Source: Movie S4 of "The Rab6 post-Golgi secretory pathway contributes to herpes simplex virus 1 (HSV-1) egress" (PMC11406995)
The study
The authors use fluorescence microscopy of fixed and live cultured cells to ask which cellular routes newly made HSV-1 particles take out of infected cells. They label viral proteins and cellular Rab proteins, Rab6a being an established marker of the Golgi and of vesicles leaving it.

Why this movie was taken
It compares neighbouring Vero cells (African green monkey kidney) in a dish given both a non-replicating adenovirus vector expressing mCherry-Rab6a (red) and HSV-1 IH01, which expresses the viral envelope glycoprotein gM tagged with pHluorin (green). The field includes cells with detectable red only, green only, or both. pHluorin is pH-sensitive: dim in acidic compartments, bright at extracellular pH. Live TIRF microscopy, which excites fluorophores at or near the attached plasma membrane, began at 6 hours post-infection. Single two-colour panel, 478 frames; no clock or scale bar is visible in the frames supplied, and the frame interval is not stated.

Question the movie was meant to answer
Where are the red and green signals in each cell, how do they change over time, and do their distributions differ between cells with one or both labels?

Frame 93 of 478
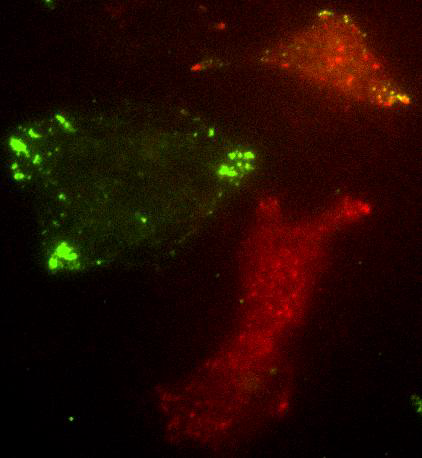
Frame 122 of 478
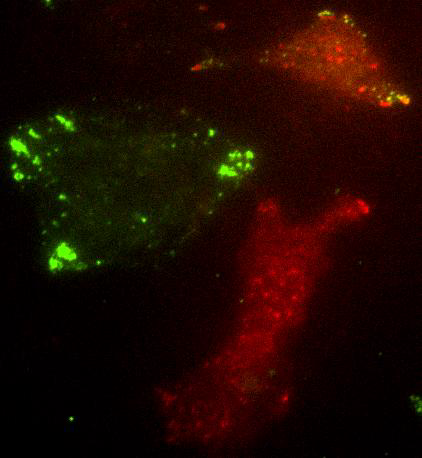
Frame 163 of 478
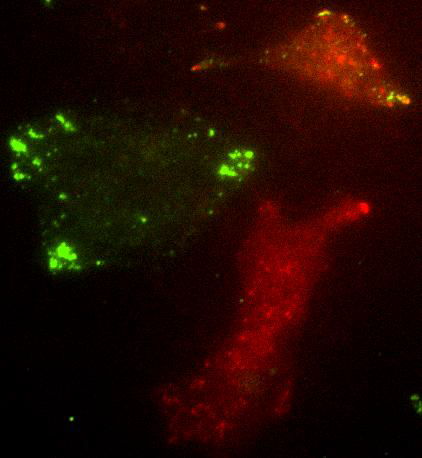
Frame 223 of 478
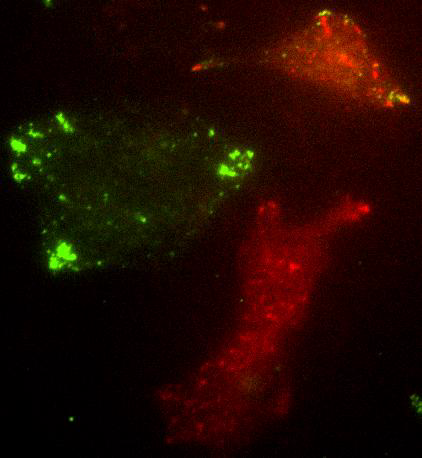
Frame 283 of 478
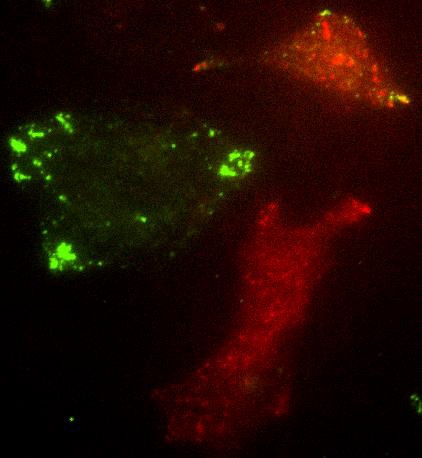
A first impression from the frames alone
Rab6a membranes build up at release sites after gM has appeared there. Seen in frames: at the edge site, gM appears at frames 139 to 143 while Rab6a falls. Rab6a returns by about 161 and becomes a persistent column by about 205 to 283. At the upper corner, gM appears at 181 to 183, and a Rab6a rod is plain beside it by 219 to 223. Both sites therefore show gM first and a large, long-lived Rab6a structure later. Established knowledge: Rab6a normally arrives on a carrier before fusion and leaves afterwards. Inference: a site that has released gM may become a docking hotspot that attracts further Rab6a carriers, or Rab6a may mark membrane retrieved after exocytosis. The background does not predict this order. With only two sites, and some Rab6a already at the edge beforehand, chance or a cell-wide shift of Rab6a to the margin remains likely.

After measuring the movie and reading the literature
Rab6a structures beside two earlier viral spots
In one infected cell, two bright Rab6a structures formed beside spots where the viral protein gM had lit up seconds earlier, but around 30 other gM events in the same cell Rab6a showed no clear average build-up, so the order may be chance at shared release areas.

Three things the claim needs could not be tested: a second doubly labelled Vero cell, a docking or endocytic marker, and a matched control for gM-poor sites alone. Movie S5 is too short. All that follows is one cell.

Both structures the first reader saw are real. After removing the red part of the green display colour, the column at the right edge rises from nothing before about frame 180 to 90 units in frames 219-283, and the rod at the upper corner from below zero to 85. At about 0.18 s per frame the lags are seconds.

The order is less clean than the stills suggest. At the edge gM spot Rab6a was present from frame 1 and strongest before gM; the column is about 12 pixels away. A Rab6a patch was there by frame 186, a gM spot moved into it at 197-201, and the large column followed. At the corner the gM spot itself gained almost no Rab6a; the rod is about 5 pixels aside and reaches towards a gM cap already there at frame 1.

Does Rab6a follow gM in general? For 30 other persistent gM onsets, the change within 13 pixels was +0.1 +/- 0.9%, up in 19 of 30. Large Rab6a onsets were not significantly enriched after nearby gM once times were randomised independently (15 onsets, p=0.10).

Several results lean the other way. Sites poor in gM beforehand show a small rise, 11 of 14 within 13 pixels (+2.1 +/- 1.2%) and 11 of 14 at the centre (+7.2 +/- 2.1%). The central rise starts with gM and may be residual bleed; the outer one lacks its own control. One less independent shuffle gave a low p value. The red-only cell had fewer large Rab6a onsets, though it is not a fair match. The gM detector also found 101 negative steps against 88 kept onsets, so I used only the 36 that persisted.

The clearer pattern is spatial: 19 edge gM sites held about seven times the Rab6a contrast of random edge positions before gM, many of them in the crowded tip. That is the paper's own point about shared peripheral sites and fits Rab6 hotspots in uninfected HeLa cells. The minority class in Fig. 7B already shows a Rab6a peak after gM.

The best reading is shared secretory territory with two examples chosen by eye. What is left as new is the order at two places, which is not established. Release-triggered docking or retrieval remains possible for a subset.

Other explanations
1. gM release makes a docking hotspot that draws in Rab6a: about 10%. For: 2 of 2 named sites, and the small isolated-site rise (11 of 14). Against: no average rise at 30 other sites; Rab6a at the edge site before gM. Mechanism untested (no docking marker).

2. Membrane retrieval after exocytosis: about 7%. For: a gM spot moves from the edge site into the Rab6a patch at frames 197-201, 1 event. Against: edge gM remains (64-82 units), so a separate arriving carrier fits too. Untested (no endocytic marker).

3. Cell-wide shift of Rab6a or focus change: a contributor, not sufficient, about 5% as main cause. Margin red rises from 86 to 95 and margin spot contrast from 28 to 42, then falls to 22; interior red also rises from 115 to 129.

4. Colour bleed or compression: about 3% for column and rod, which stay strong after unmixing; quite possible for the small red rises exactly at gM spots.

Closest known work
PMC11406995 (source; opened) is nearest. Same: markers, this field, shared peripheral sites, and event-aligned Rab6a before and after gM (in PK15). Different: no timing of Rab6a by site in Vero cells. Left as new: only the order at two places in one cell, which is not established as a rule.

PMC6605799 (passages opened): RAB6-dependent exocytosis at hotspots near focal adhesions in HeLa cells, no virus; explains shared sites.

PMC10883806 (passages opened): HSV-1 gM-pHluorin particles leave singly at preferential sites, attributed to microtubule layout; the passages read give no Rab6a timing.

PMC4959669 (passages opened): PRV gM exocytosis aligned with Rab6a, rising gradually beforehand; different virus, PK15 cells.

PMC7360120 (search summary only): ELKS1 captures Rab6 cargo at nerve terminals; a possible docking mechanism, not tested here.

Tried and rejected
Colour bleed as the cause of the rod and column (both persist after unmixing). Drift and duplicate frames. Clean gM-first order at the edge (Rab6a precedes gM). A rise at all gM sites, though isolated sites show a small one. The one low p value was not reproduced with independent randomisation. Red-only cell as a no-gM comparison: Rab6a onsets of the same kind occur, but fewer large ones (7 against 15 above 40 units, 1 against 7 above 50, 0 against 3 above 60). This leans towards the reader's idea, but the cell has another shape and Rab6a level, so it is not a fair control.

Not run, calls exhausted: matched random-time control for isolated sites alone, a matched edge control with the tip excluded, and a second Vero cell with both labels. A check failed on an import; part of a check failed and was redone in a check.

